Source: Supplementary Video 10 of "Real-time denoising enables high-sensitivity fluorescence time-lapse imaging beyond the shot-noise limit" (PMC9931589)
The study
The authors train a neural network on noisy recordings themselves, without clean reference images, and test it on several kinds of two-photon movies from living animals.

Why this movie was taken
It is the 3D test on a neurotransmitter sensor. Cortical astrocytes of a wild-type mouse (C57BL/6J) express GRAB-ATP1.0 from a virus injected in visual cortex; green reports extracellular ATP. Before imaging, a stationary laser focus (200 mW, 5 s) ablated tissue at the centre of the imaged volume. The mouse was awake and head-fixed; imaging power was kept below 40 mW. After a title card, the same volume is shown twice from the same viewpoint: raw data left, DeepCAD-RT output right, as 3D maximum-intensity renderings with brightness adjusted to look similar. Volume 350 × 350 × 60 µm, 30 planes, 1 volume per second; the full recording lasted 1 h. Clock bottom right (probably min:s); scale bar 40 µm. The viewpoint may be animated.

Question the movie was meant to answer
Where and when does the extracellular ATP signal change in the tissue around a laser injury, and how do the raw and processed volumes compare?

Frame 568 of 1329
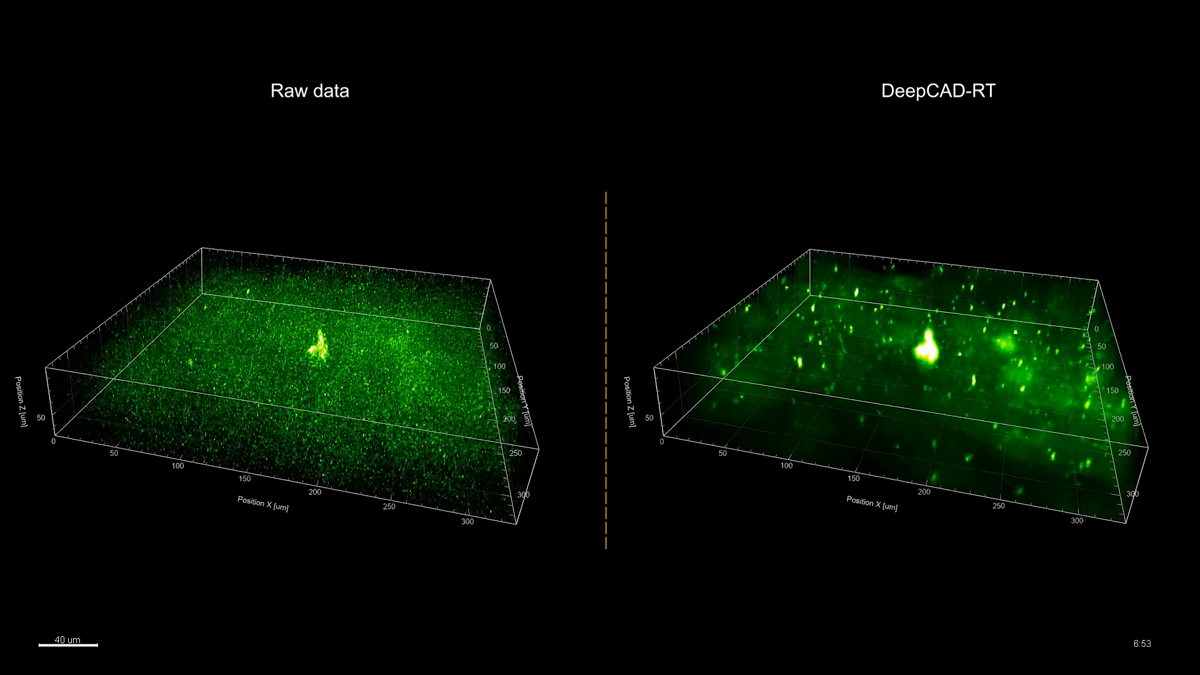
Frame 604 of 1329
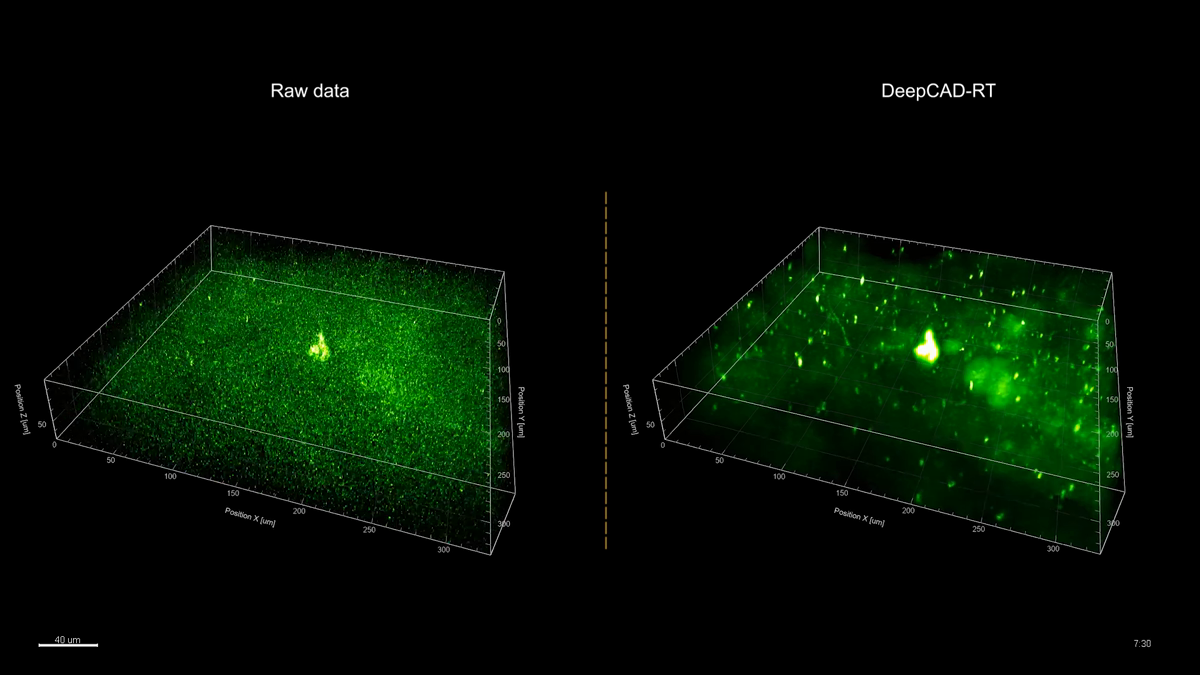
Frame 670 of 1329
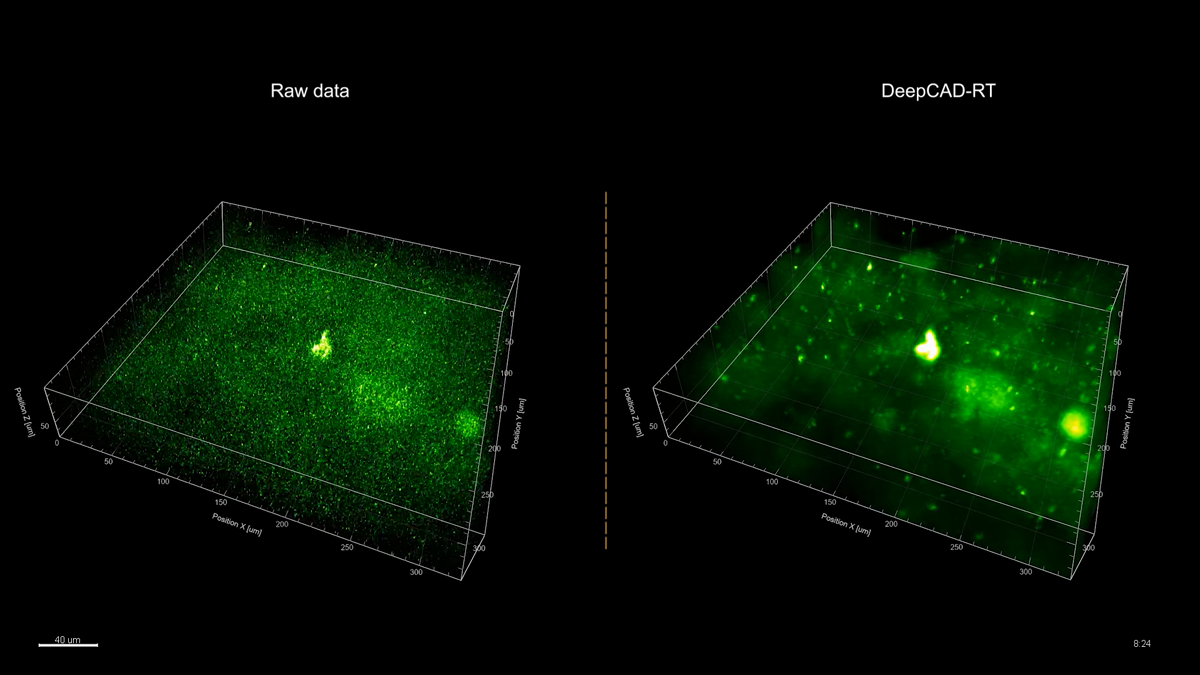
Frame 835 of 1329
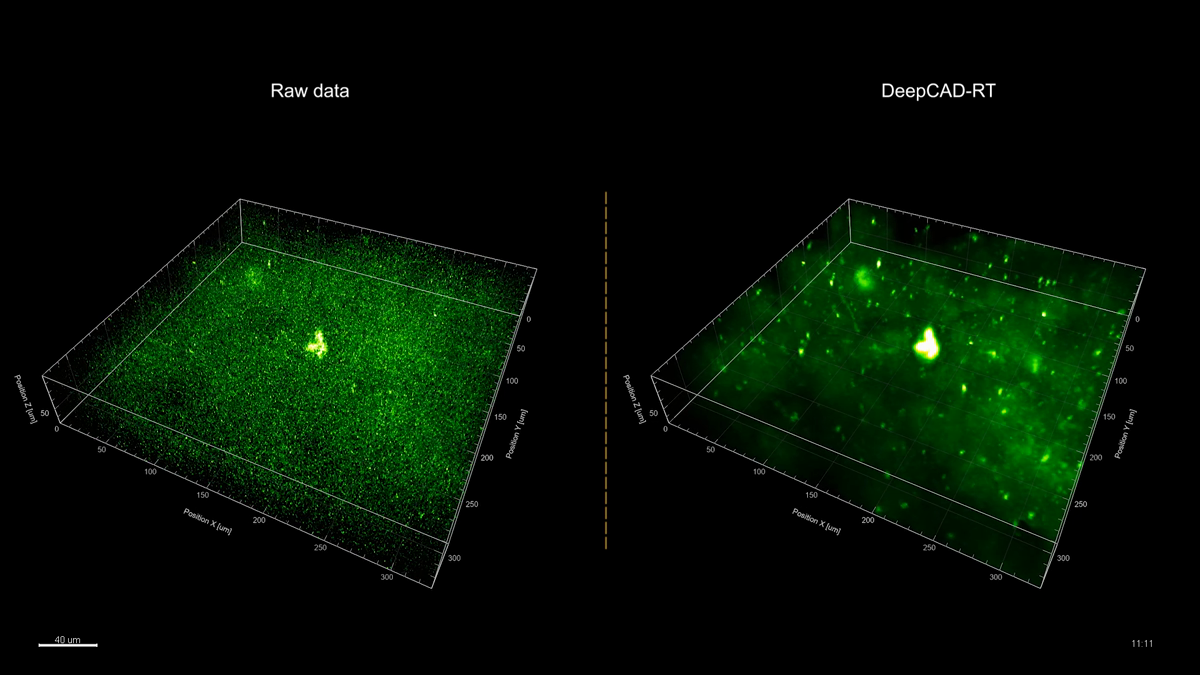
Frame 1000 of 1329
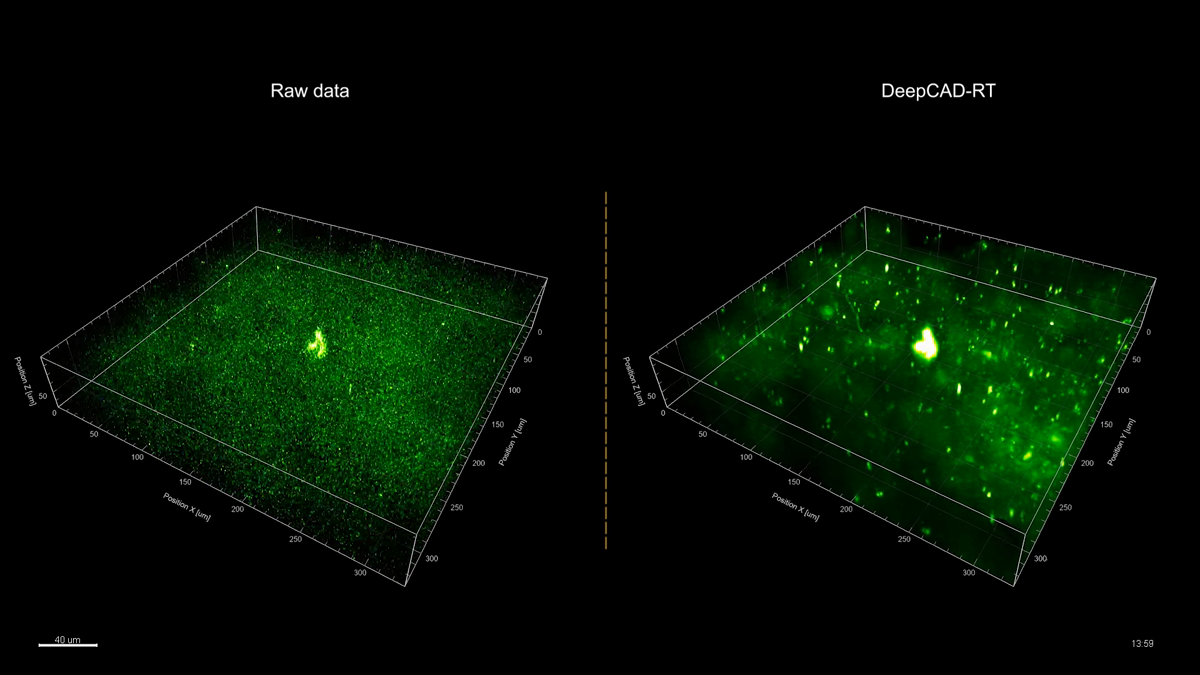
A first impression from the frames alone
A possible recurrent release site beside a vessel-like dark gap. Seen: soft patches appear next to the same dark gap in frame 568 (faint), frames 670-688, frame 876 (strong, also in raw), frames 1101-1139 and frame 1214. The notes treat these as separate far-edge events, but their position relative to the gap looks similar each time, despite the changing view. Established knowledge: a signal-free tube in sensor-labelled cortex is often a blood vessel, and astrocyte endfeet line vessels. Inference: this may be a perivascular source (endfoot, perivascular macrophage, pericyte or vessel wall) releasing ATP repeatedly more than 100 µm from the burn. The gap could instead be unlabelled tissue or the brain surface.

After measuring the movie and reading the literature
Repeated ATP flashes near a vessel-like gap
A small patch of mouse cortex about 0.1 mm from a laser burn, and within about 20 µm of a dark vessel-like gap, lit up with ATP about nine times in the movie (four of them clear in the unprocessed data), but one such patch out of 20 cannot show that the vessel has anything to do with it.

First, what could not be tested: there is no vessel dye and no unprojected volume, and only one site lies beside the gap. Whether the vessel matters is therefore open.

The reader saw soft ATP patches return beside one dark gap. I removed the moving viewpoint by fitting a camera to the box and following it through every frame.

The flashes recur. Nine onsets appear in the denoised panel; four (frames 658, 868, 946, 1138) also stand out clearly in the raw data, and five do not. The big ones jump and then fade over about a minute, while control spots stay flat.

They are not all one point. Centroids spread over about 35 µm, and one shared point leaves errors up to 10.8 pixels. Three of eight measured events coincide to half a pixel, but only one of those three is clear in raw. I call this a hot domain that may contain one precise repeater.

The gap is very probably a vessel. Carving from many views gives a dark region entering the back wall and upper face, and Fig. 5c shows a tapering dark tube with labelled tissue on both sides in that corner.

The evidence on the vessel link points both ways. For it: 8 of 44 well-detected events lie within 20 µm of the gap at depths of 30-40 µm, although only 2-3% of labelled tissue does, and this is the busiest of 20 sites. Against it: all eight belong to one site, picked because it sits beside the gap; one site of 20 there is unremarkable. Only 1-3 of 44 events are within 12 µm, and the strongest is 17-19 µm away. A slanted maximum projection also makes separate things look adjacent. I first read the paper's event map as showing no events near the gap, but a calibration shift of 10-20 µm changes that answer, so I no longer use it.

Recurrence is not unique to this place: five other sites have three or four events, and in Video 9 two of 23 sites fire twice. 

The paper already marks what looks like the strongest flash and plots a cluster here; the passages I read do not discuss recurrence or vessels. A review describes similar focal events without laser injury. Verdict: real recurrent flashes, already plotted; a perivascular source is possible but unproven, and cell type and mechanism are untested.

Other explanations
(1) Perivascular source (endfoot, macrophage, pericyte, wall), about 20%. FOR: Fig. 5c shows a tapering dark tube with labelled tissue on both sides in this corner; 8 of 44 movie events are within 20 µm. AGAINST: only 1-3 of 44 are within 12 µm; the strongest event is 17-19 µm off; 1 of 20 sites only. My hand-reading of Fig. 5d (122 of 196 circles) put 0 events within 15 µm, but this is not usable as evidence: shifting the map by -10 to -20 µm in y, comparable to the 10-20 µm calibration mismatch, gives 5-10 events within 20 µm, and overlap hides circles. 
(2) One fixed point source for all events, about 8%. FOR: 3 of 8 coincide within 1-2 µm in the denoised data. AGAINST: joint-fit residuals up to 10.8 px; 2 of those 3 are not clear in raw. 
(3) Denoising or display artefact: below 3% for the 4 raw-clear events; not excluded for the 5 weaker ones. 
(4) Gap is not a vessel, about 10-15% (overlaps with the others). 
(5) Driven by the burn: untested; no uninjured control of this volume.

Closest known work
PMC9931589 (source, opened): same events, site cluster and dark tube visible; no recurrence or vessel analysis. 
PMC10830686 (opened, review), the nearest outside paper: reports Wu et al. 2022 (LPS increases localized cortical ATP events about 10 µm wide on GRAB-ATP astrocytes) and Hatashita et al. 2023 (varied spontaneous ATP events in slices and anaesthetised mice). Same: focal events of similar size on the same sensor family. Differs: no laser injury, and no vessel distance in the passages read. The two original papers were not opened. 
Left as new: only the measured recurrence of one site (4 raw-clear events of 9) near a vessel-like gap. 
PMC7398694 and PMC6362239: listed in searches only, not opened. The ten searches (35 among them) returned no paper on recurrent perivascular ATP sites; coverage is limited to openly licensed papers.

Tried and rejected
First camera fit failed (left-handed axes) and was corrected by flipping z. Per-event depth from parallax: rotation too small. Loose event list (90) contained lesion-edge artefacts; redone with 44 strict events. My earlier argument that Fig. 5d events avoid the gap is withdrawn because it flips with a 10-20 µm calibration shift. My earlier null used all positions; the labelled-tissue null is now included and goes against the chance reading at event level. Side-view frames about 380-490 were not used for timing, since projection raises all signals.

